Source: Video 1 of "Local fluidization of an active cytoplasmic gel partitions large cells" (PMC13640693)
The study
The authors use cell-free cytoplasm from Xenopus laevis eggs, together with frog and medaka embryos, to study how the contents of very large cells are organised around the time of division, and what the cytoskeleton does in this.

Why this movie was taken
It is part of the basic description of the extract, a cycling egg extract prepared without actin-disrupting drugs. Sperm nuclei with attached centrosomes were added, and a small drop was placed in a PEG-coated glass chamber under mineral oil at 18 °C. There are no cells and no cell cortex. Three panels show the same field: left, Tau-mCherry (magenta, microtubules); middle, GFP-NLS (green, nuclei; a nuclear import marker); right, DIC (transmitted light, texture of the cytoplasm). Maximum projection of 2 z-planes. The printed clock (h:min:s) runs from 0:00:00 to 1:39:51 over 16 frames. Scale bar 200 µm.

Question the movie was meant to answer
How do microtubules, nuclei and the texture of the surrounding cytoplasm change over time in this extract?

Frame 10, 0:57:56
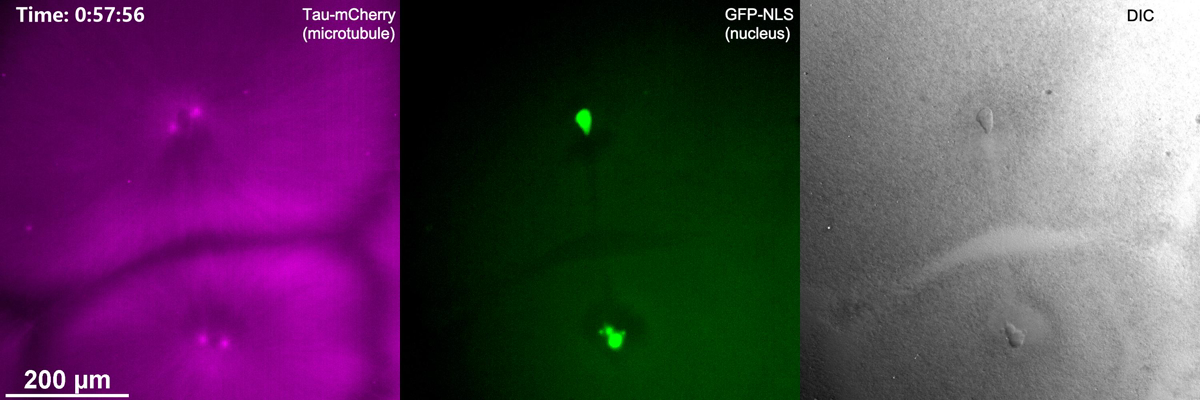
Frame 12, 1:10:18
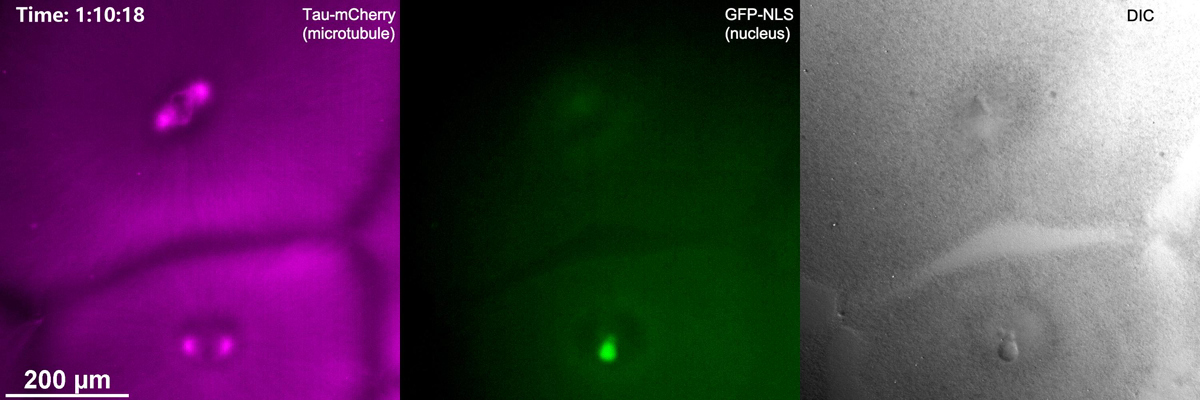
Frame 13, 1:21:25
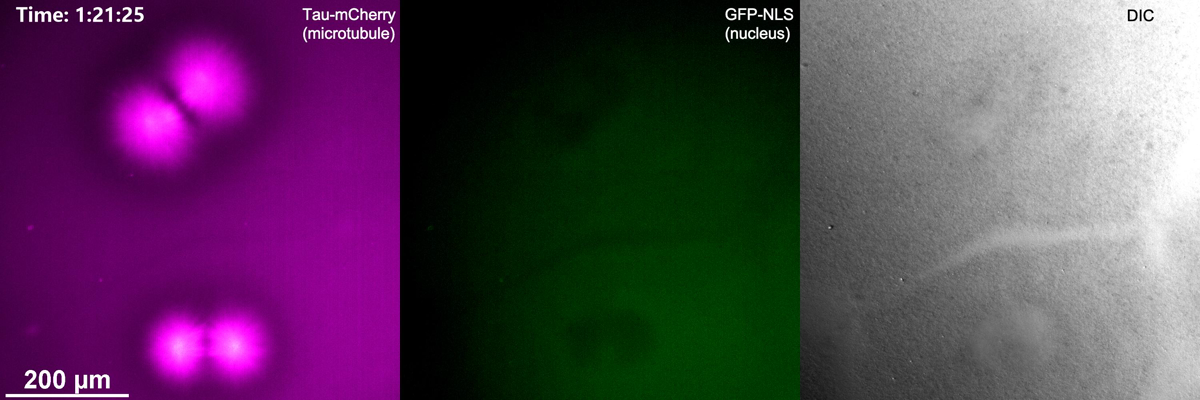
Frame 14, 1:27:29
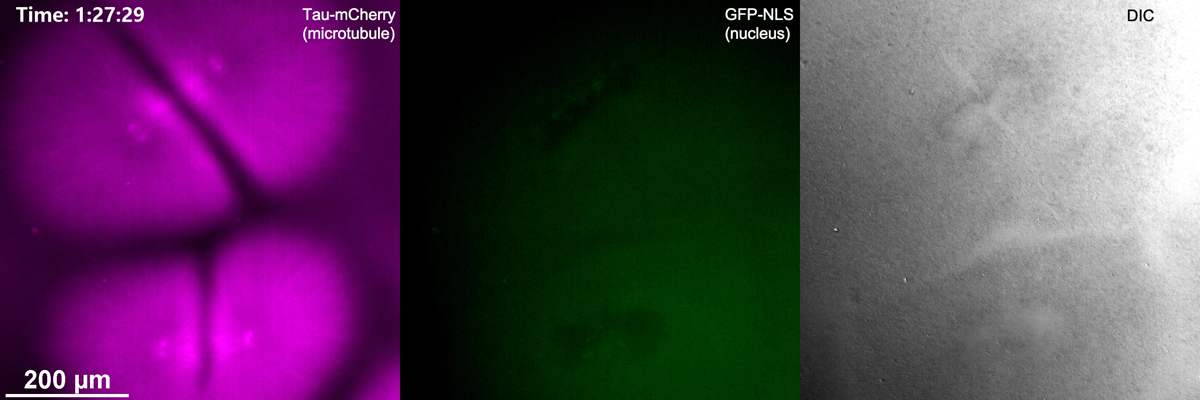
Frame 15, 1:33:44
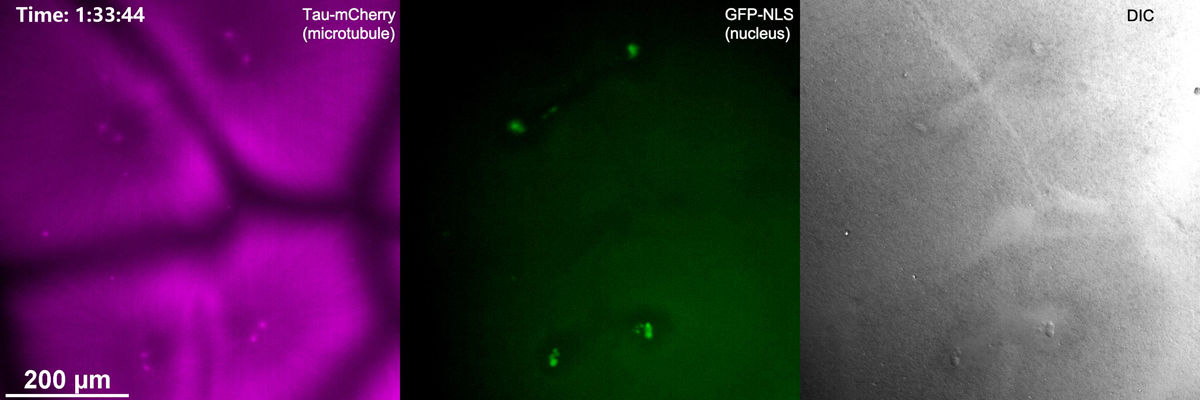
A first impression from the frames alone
Cytoplasmic texture keeps the partition through mitosis after the microtubule border has disappeared. Seen: by frame 13 Tau-mCherry contrast across the inter-unit border is gone, yet the smooth DIC streak remains, narrower (about 48 to 33 µm). The original DIC band likewise outlasts most of its Tau contrast in frames 5-6. Only after new asters meet does the old streak blur while fresh streaks form along the new borders (frames 14-16), partly offset from it. Inference: organelle patterns relax more slowly than microtubules turn over, so the cytoplasm holds a short-lived memory of territories across mitosis. The offset argues that the memory biases new borders weakly, if at all. A function is not shown.

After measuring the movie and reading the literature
Cleared cytoplasm band outlives the microtubule border
In frog egg extract, the clear strip between two cell-like territories was still there in the next division after its microtubule border had gone (2 of 2 strips in one movie), which the source paper already describes as often happening.

When a large egg divides its cytoplasm, two microtubule asters meet and a strip between them is cleared of organelles. Does the strip outlive the microtubules?

What could not be tested comes first. This movie has no organelle label, thickness measure or CPC channel, and 11 min pass between the key frames. The cause of the persistence is therefore inferred.

The persistence itself is seen in 2 of 2 DIC bands in this one field. In the daughter border the Tau trough goes from -34% to a slight rise while the DIC streak keeps 29.5 of 34.5 grey levels; displaced positions give 0.3 ± 3.8 against 26.6. In the original band, Tau goes from -43 to -9 to +5 in frames 4-6 while DIC goes from 33 to 33 to 19, and a second stretch agrees. In frame 14 the DIC line is still in place in 12 of 12 columns, while the new microtubule border lies 34-54 µm away in 6 of 12. The streak is thus not an image of microtubules.

Some measurements go against a tidy story. The displaced Tau null is wide, so absence of the border rests on the profile shape and on the second band. The streak's width goes 54, 34, 43 µm, not a steady narrowing. GFP is low on the streak, but one null position is as large, and a thinner layer would look the same. Fading starts by frame 13, before the new asters meet.

In a second movie, a labelled vesicle gap is present at 3 of 3 mitoses, one of them weak. There the EB1 border had already gone before mitosis, and the movie is probably the LatB-treated one, unlabelled as such. It supports survival of a gap through mitosis, not its timing against microtubules, and is not a clean untreated repeat. The other 4 movies opened cannot test it.

A slowly refilling organelle-poor zone is the likely cause. The paper's bead diffusion (0.03-0.09 µm²/s) implies 6-11 µm of spread in 11 min, too little to erase the strip. Active upkeep remains possible.

Whether the remnant biases new borders is undecided: half the columns match, half do not, in one border.

The authors already state that depletion 'was often stable beyond the following mitosis' (Fig. 2e, Video 3) and note low DIC contrast in the actin-depletion zone. Their figures could only be read as captions. What is left is a few DIC numbers and one offset, so interest is low.

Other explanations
1. Active maintenance (residual CPC, keratin). For: CPC stays on the midplane through interphase; non-steady narrowing. Against: the band fades; no channel tests it. About 20%.
2. Drop thickness, focus or DIC shading. For: GFP is also lower on the streak, as a thinner layer would give. Against: texture falls too, a new streak appears on the new border by frame 15, and a labelled vesicle gap behaves alike. A contributor is possible; about 10% as main cause.
3. Leftover microtubules. Against: no Tau trough in 2 of 2 bands, and Tau and DIC lines 34-54 µm apart in 6 of 12 columns in frame 14. For: the displaced Tau null is wide in frame 13. Under 5%.
4. Clipping or repeated frames. Clipped upper rows were dropped; saturation is 0 in the original-band windows and the scene changes in every frame. Under 2%.

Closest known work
PMC13640693 (source, opened): same phenomenon stated for organelle depletion; differs in label (vesicles, not DIC). Left as new: only the DIC numbers and the frame-14 offset from one field.
PMC12979205 (opened in part): frog-extract compartments divide over multiple cycles, and cytochalasin-treated zebrafish show low-density microtubule and actin regions between compartments over multiple cycles; in the parts read it does not follow a gap through mitosis.
PMC7759381 (not opened, abstract opening only): organelles, F-actin, keratin and soluble fluorescein move outward with asters.

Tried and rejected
Leftover microtubules: rejected by Tau in 2 of 2 bands and the frame-14 offset. Clipping: rejected for the windows used. Thickness test with GFP: inconclusive. Refill fit: not possible. Displaced Tau null: too wide to be decisive in frames 12-13. My first fixed-window scan of media-6 switched between bands after frame 11; replaced by the full-width scan in a check, whose 'deepest' position can also switch and sometimes sits in a different band. A listing showed other movie folders on disk; I tried to view four before opening them and was refused, then read only the five opened movies.

